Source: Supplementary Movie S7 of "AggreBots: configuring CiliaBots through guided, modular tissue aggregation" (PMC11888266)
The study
The authors grow spheroids from human airway basal stem cells (CiliaBot building blocks, CBBs), join them while immature, and let them mature into ciliated tissues (AggreBots) with cilia on the outer surface. They test how shape and cilia distribution affect motility.

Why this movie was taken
To observe surface cilia in a hybrid AggreBot made from one CBB of non-diseased donor cells (ND) and one CBB of cells with CCDC39 mutations from primary ciliary dyskinesia (PCD), a genotype described as giving immotile cilia. The mature AggreBot is embedded in collagen type 1 gel to limit whole-tissue movement. Single greyscale transmitted-light view, no fluorescent marker; no label shows which side is ND or PCD. Methods: EVOS M7000, 40X objective, recorded at 30 frames per second; videos were stabilised for analysis, but whether this file is the stabilised version is not stated. No clock is printed; playback speed is not stated. Scale bar 75 µm.

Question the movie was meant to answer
Is there ciliary motion at the surface of this hybrid AggreBot, and if so, how is it distributed around the outline?

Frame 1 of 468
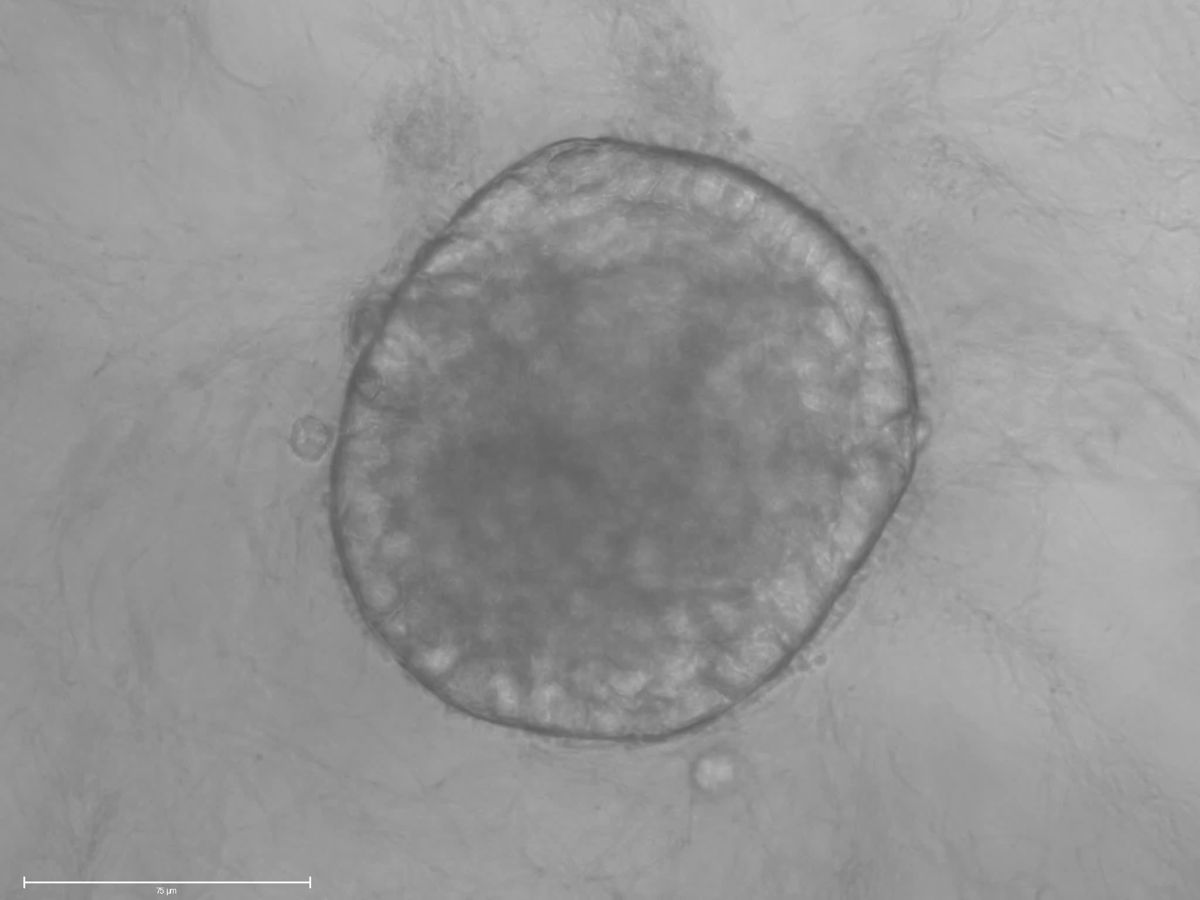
This AggreBot is a fused airway epithelium turned inside out, with its apical, cilia-bearing surface facing the surrounding gel. In healthy airway, dynein arms on the axoneme's microtubule doublets slide them against each other, and the restrained sliding bends each cilium in a beat, typically several to more than ten times a second. CCDC39, with CCDC40, forms the ruler that spaces the inner dynein arms and the nexin-dynein regulatory complex; without it, cilia can still grow but their axonemes are disorganised and they cannot beat effectively. Joining ND and CCDC39-mutant tissue therefore tests whether motility stays confined to one part of the surface. Collagen holds the body so that ciliary motion can be separated from swimming.

The two building blocks have merged into one compact body about 150 µm across, with a continuous smooth outline and no obvious seam. A paler rim of packed, partly column-like cells, probably the surface epithelium, surrounds a dense core too thick to see through. Collagen fibres and a few rounded cells, probably shed, lie around it. A faint fringe outside parts of the edge could be cilia, but also gel or debris. One still frame cannot show beating, nor which side is ND.

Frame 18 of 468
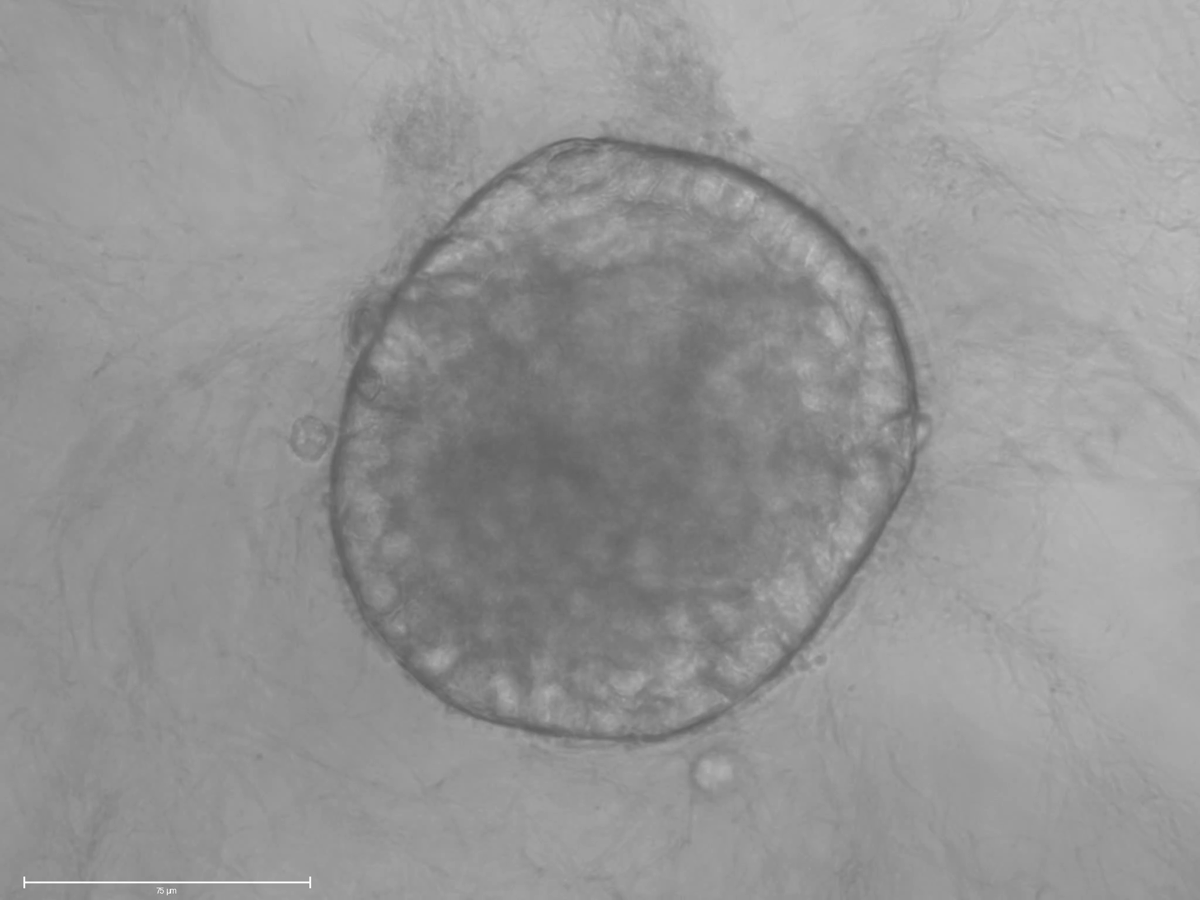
The AggreBot's cilia are already beating while its body stays anchored. In roughly half a second, if the file keeps the 30 frames per second recording rate, the fringe just outside the crown, the upper flank, the notch and the flank below it changes posture from every frame to the next. The change lies in a band about 1–6 µm beyond the apical edge, where cilia would stand, and is roughly ten times the flicker of the cell-free gel. Dynein-driven bending explains this: the shafts sweep while their basal bodies stay fixed in the cells, so the rim keeps its shape. At about 6–7 beats per second, each cilium fits in three or four strokes here.

A shorter stretch on the shoulder beyond the crown beats too. The opposite flank and the lower side do not differ from the gel. Collagen holds the body, so this beating does not turn or move it, though stabilisation could also hide small drift. Which donor made each stretch is not labelled, but motility clearly belongs to only part of the outline.

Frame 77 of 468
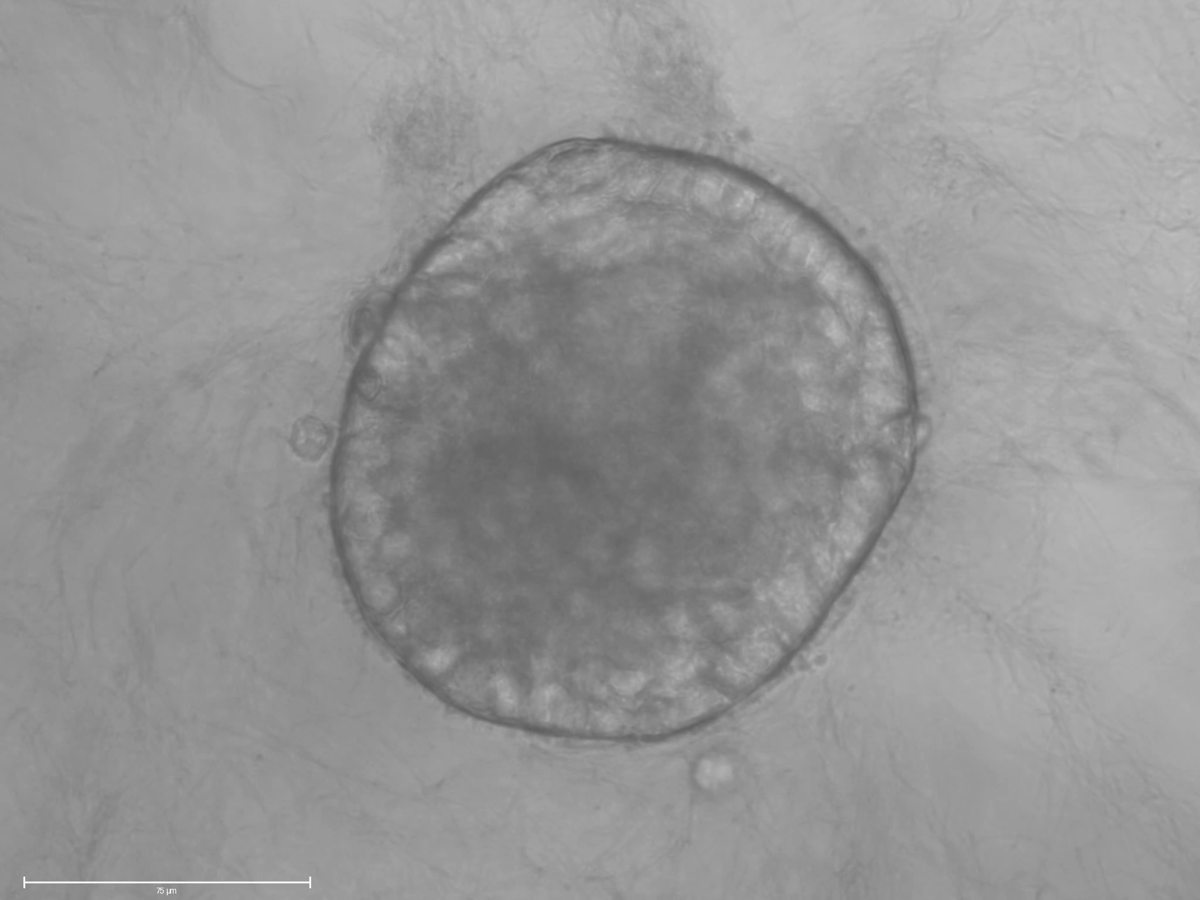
The AggreBot's cilia beat steadily over about two more seconds, if the recording rate was kept, and only on about half of the outline. One active arc, about 185 µm long, runs from the crown along the upper flank, past the notch and some 50 µm beyond it; a second, about 40 µm, covers the shoulder on the other side of the crown. Between them lies a short stretch with only weak motion. The remaining arc, about 225 µm along the opposite flank and lower side, stays as still as empty gel, although its edge is just as sharp.

The beat has a preferred rhythm: about 7 per second at the crown and just above the notch, and 6–7 elsewhere. A recurring rhythm is what axonemal bending gives and what random jiggling of granules would not.

The body still shows no net movement, so the strokes are too weak, or too balanced, to shift it in collagen. A half-and-half split fits one ND and one CCDC39-mutant building block that stayed in separate territories, but that is an inference.

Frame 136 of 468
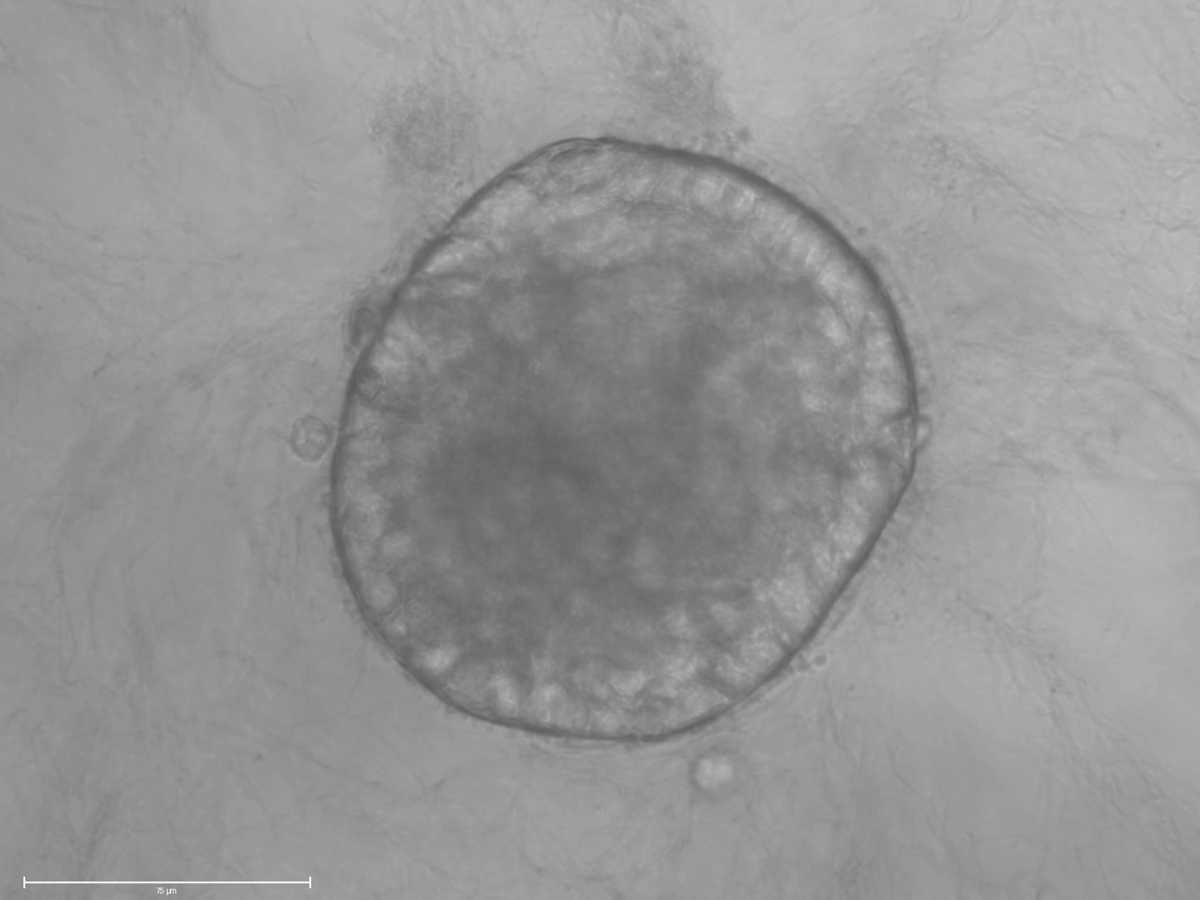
The AggreBot's two kinds of surface now act differently on what lies beside them. The rounded cell next to the flank opposite the notch sits only a micrometre or two from the edge, within a cilium's reach, yet it does not rock: its position is as steady as the gel's. The fringe on that flank shows no beat either, so nothing is pushing the cell.

On the beating upper flank, a granule a few micrometres off the surface is jerked back and forth by up to about 1 µm during these two seconds, if the recording rate was kept, and returns to almost the same place. Cilia striking it, or stirring the mucus that holds it, would do this.

The column-like rim cells keep their neighbours throughout, as expected for an epithelium bound by junctions. Stillness near the rounded cell therefore probably reflects inactive or absent cilia rather than a cell pinned against an active stroke, although cilia themselves cannot be counted there.

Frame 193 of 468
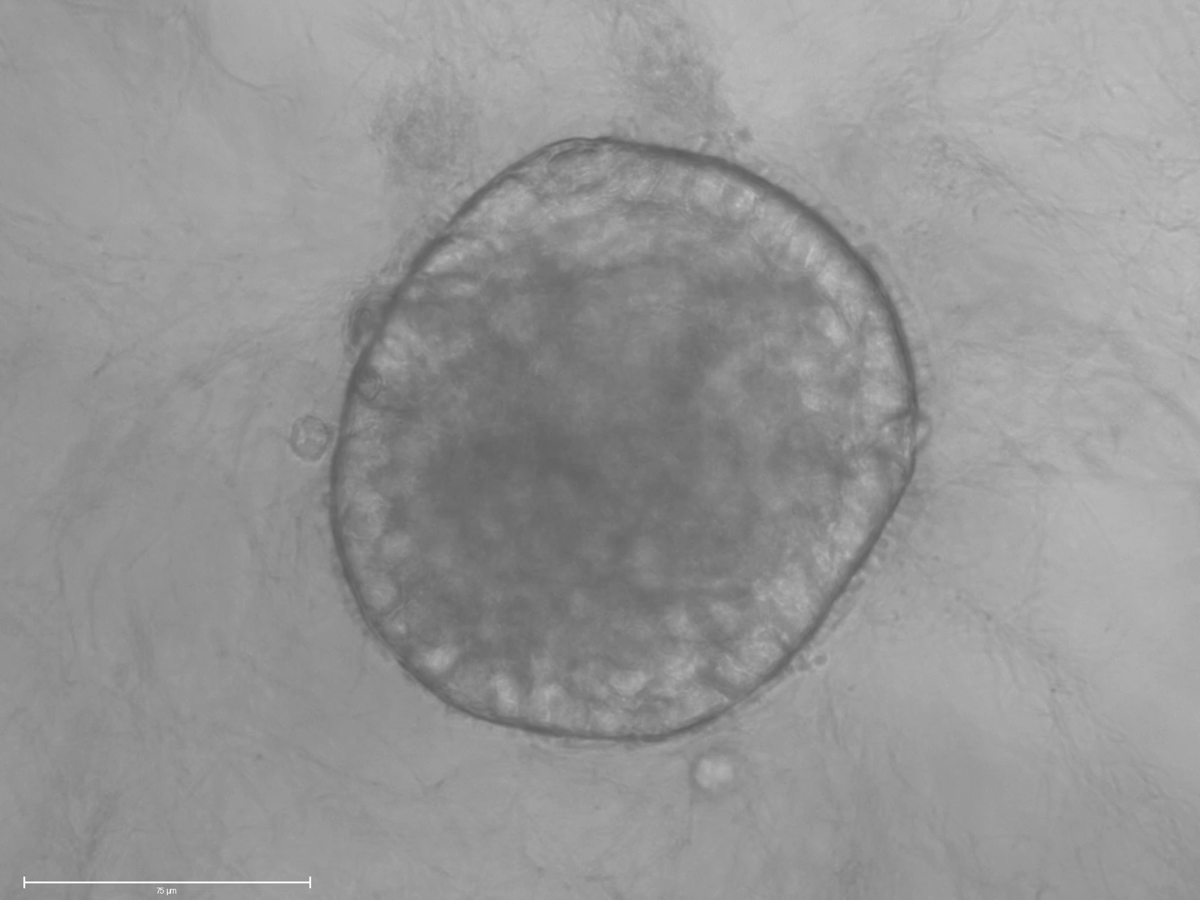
The AggreBot keeps beating for about two more seconds, if the recording rate was kept, along the same crown-to-below-notch arc and the shoulder beyond the crown, with no spread into the quiet flank and lower side. The rim cells and notch hold their places because cilia are anchored by basal bodies in the apical cytoplasm and sweep while the cell bodies beneath stay still.

The upper part of the core, toward the crown, also shimmers rhythmically, about 4 times per second, over a patch roughly 45 µm across. The lower core, beneath the still outline, shows no such rhythm, so the shimmer is not general flicker. It is probably cilia on the surfaces facing toward or away from the lens, seen through the tissue, though cilia lining an enclosed lumen would look alike. Its rhythm is slower than the rim's 6–7 per second, so it comes from a different group of cilia. It lies on the motile half, which suggests the half is a cap of tissue and not merely a line along the outline.

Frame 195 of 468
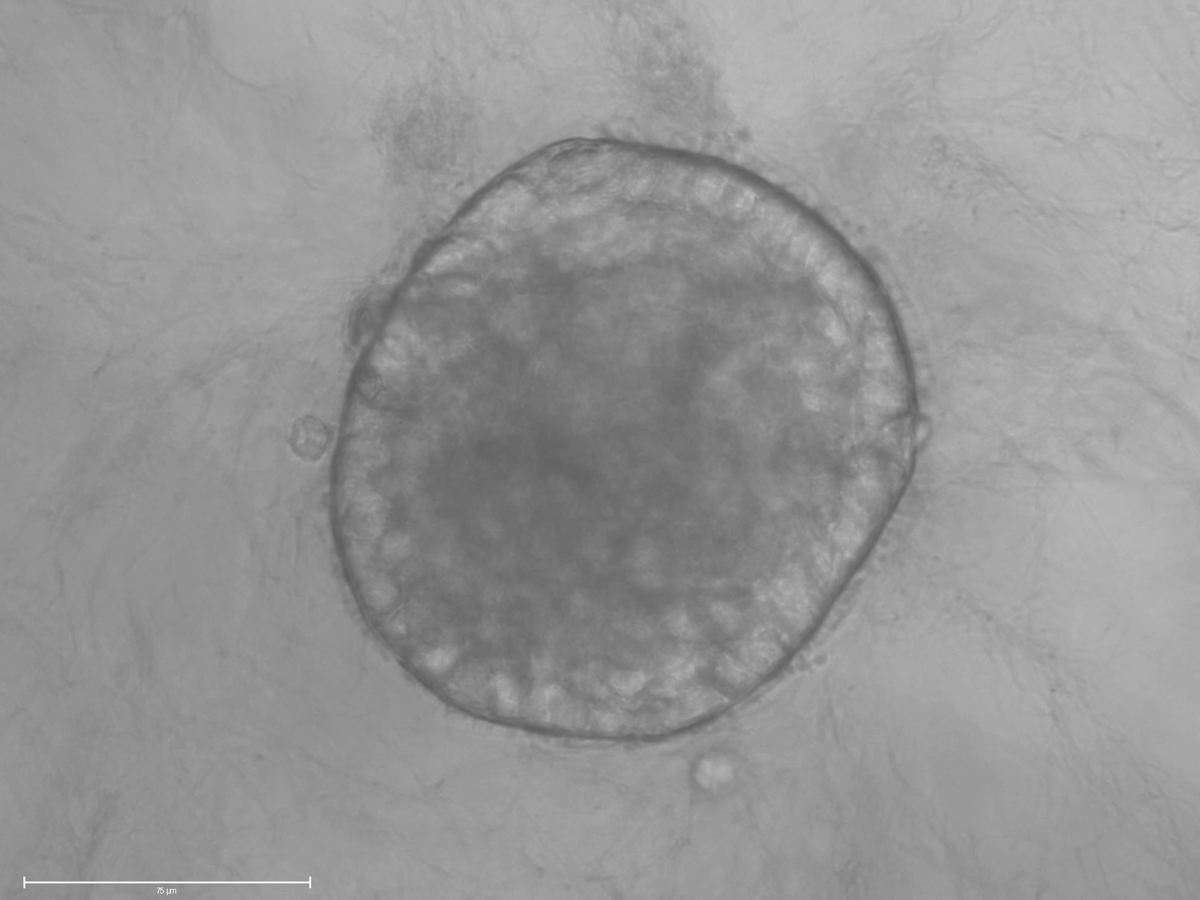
The AggreBot's cilia change posture within these two frame steps, about 0.07 seconds if the recording rate was kept, while the cells beneath them stay put. That is about half of one stroke cycle at the 6–7 beats per second seen so far. At the crown, a small tuft that leaves its spot clear at the start has swept across it and darkened it by the end. The fringe along the upper flank, beside the notch and below it is rearranged at the same time, four to nine times more than the gel or the still flank.

The whole picture flickers slightly more than usual over these frames, but that affects gel and tissue alike and does not produce a band confined to a few micrometres above the apical surface. Individual shafts are too thin and crowded to assign a power and a recovery stroke.

The flank opposite the notch again changes no more than the gel, as cilia that cannot bend, or a lack of cilia, would leave it.

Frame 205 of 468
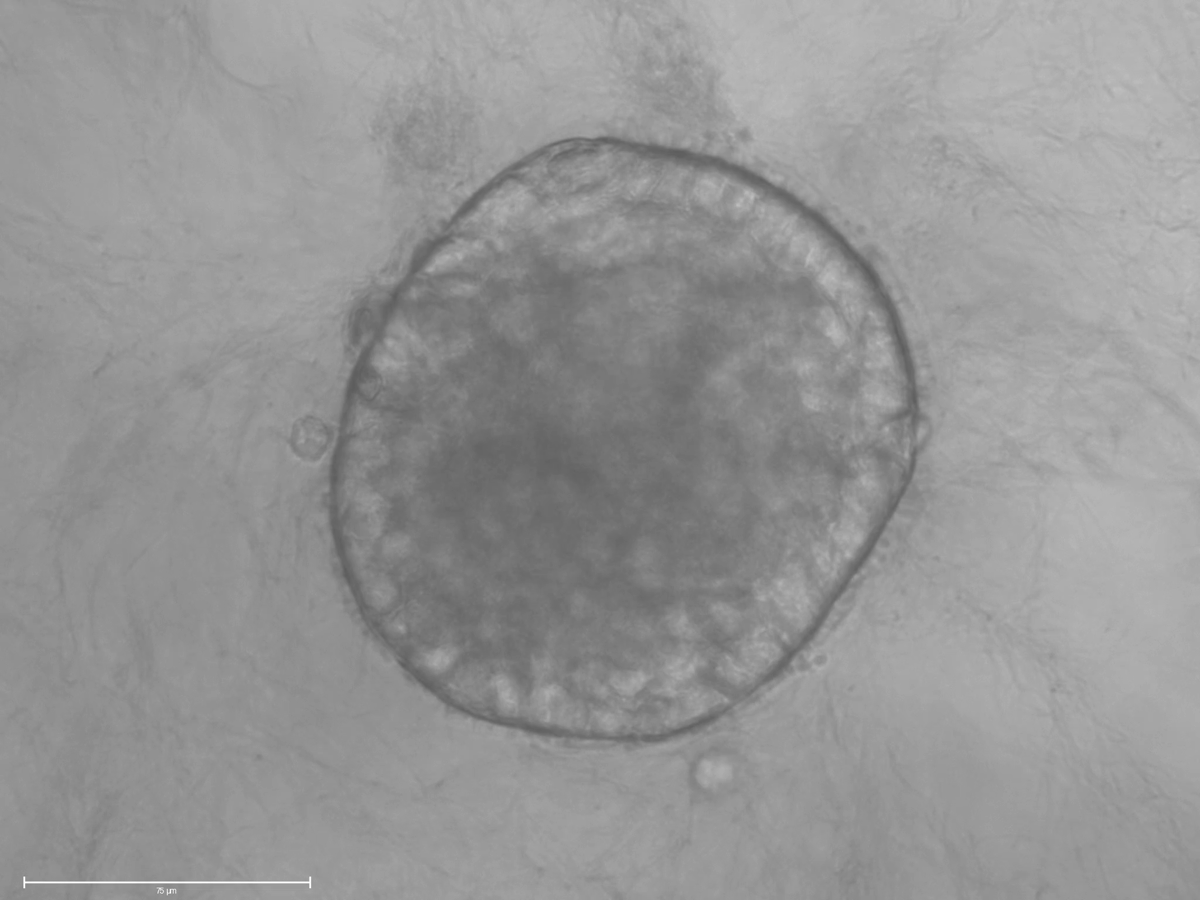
The AggreBot's cilia complete about two strokes in this third of a second, if the recording rate was kept. At the crown, the tuft covers the same spot, clears it and covers it again about every four frames, so the strand that looks sharp at one moment and faint at the next is one group of cilia at different phases of its stroke. The fringe along the upper flank, at the notch, below it and on the shoulder beyond the crown alternates likewise, while the opposite flank and lower side match the gel.

The rim cells and the farther granules hold position, so the beating drives no visible flow past the tissue. Collagen or mucus just outside probably resists it. Cilia, known to be about 0.2–0.3 µm thick, are near the limit of visibility singly; what shows here is mostly tufts moving together. The lower core does not share the rhythm, which argues against whole-field flicker.

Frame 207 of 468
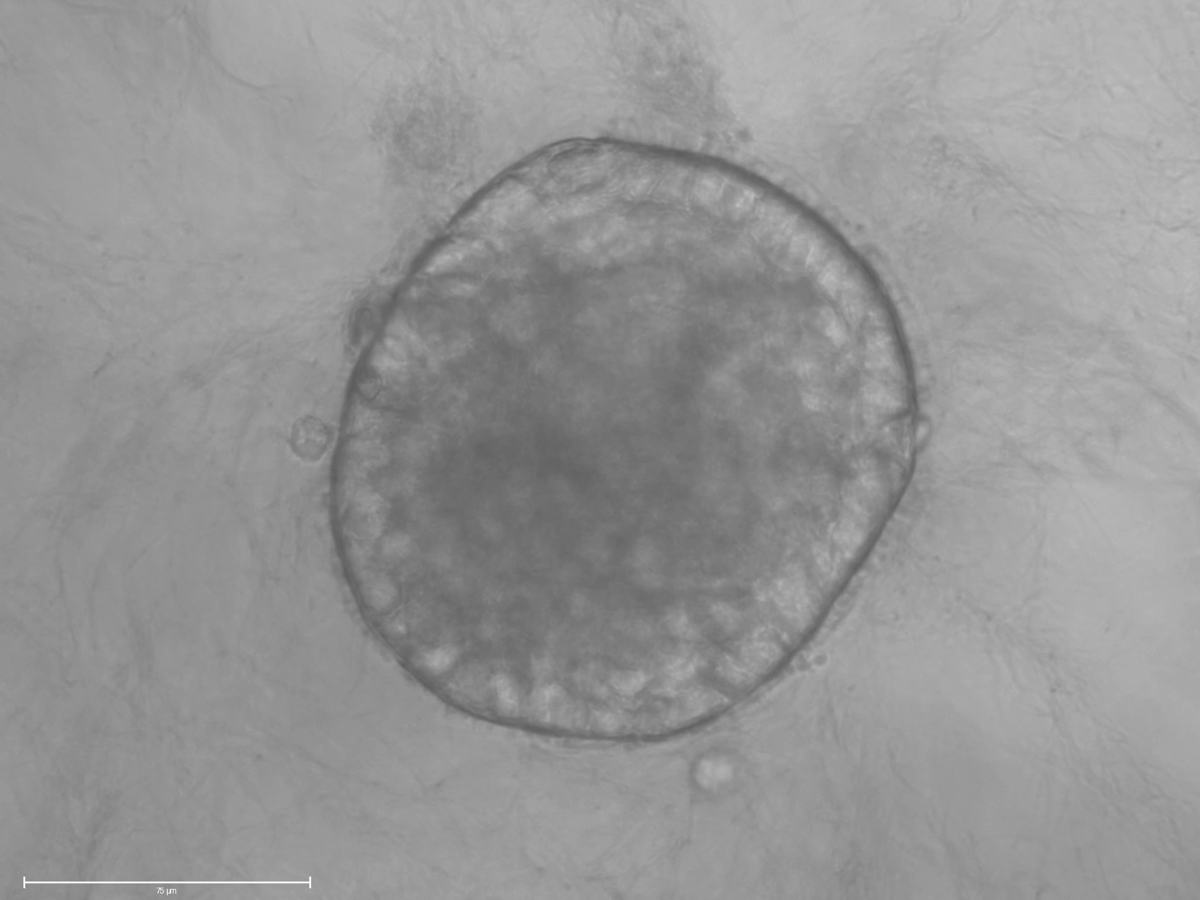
The AggreBot's cilia sweep on through another half stroke in these two frame steps, about 0.07 seconds if the recording rate was kept. At the crown, the spot covered by the tuft at the start is clear by the end. Just above the notch, short cilia-like strands stand out from the apical edge and their dark and light bands shift along the edge from frame to frame, about five times more than the gel changes. They are therefore moving cilia rather than stiff cilia or collagen fibres. They look sharp here because a short exposure can catch a tuft near the end of its stroke, when it moves slowly.

The attached cell at the notch and the rim cells keep their places, so the force stays with the cilia. The notch itself lies well inside the beating arc, with motion on both sides. If the still half is CCDC39-mutant tissue, the notch does not mark the join between the two donors.

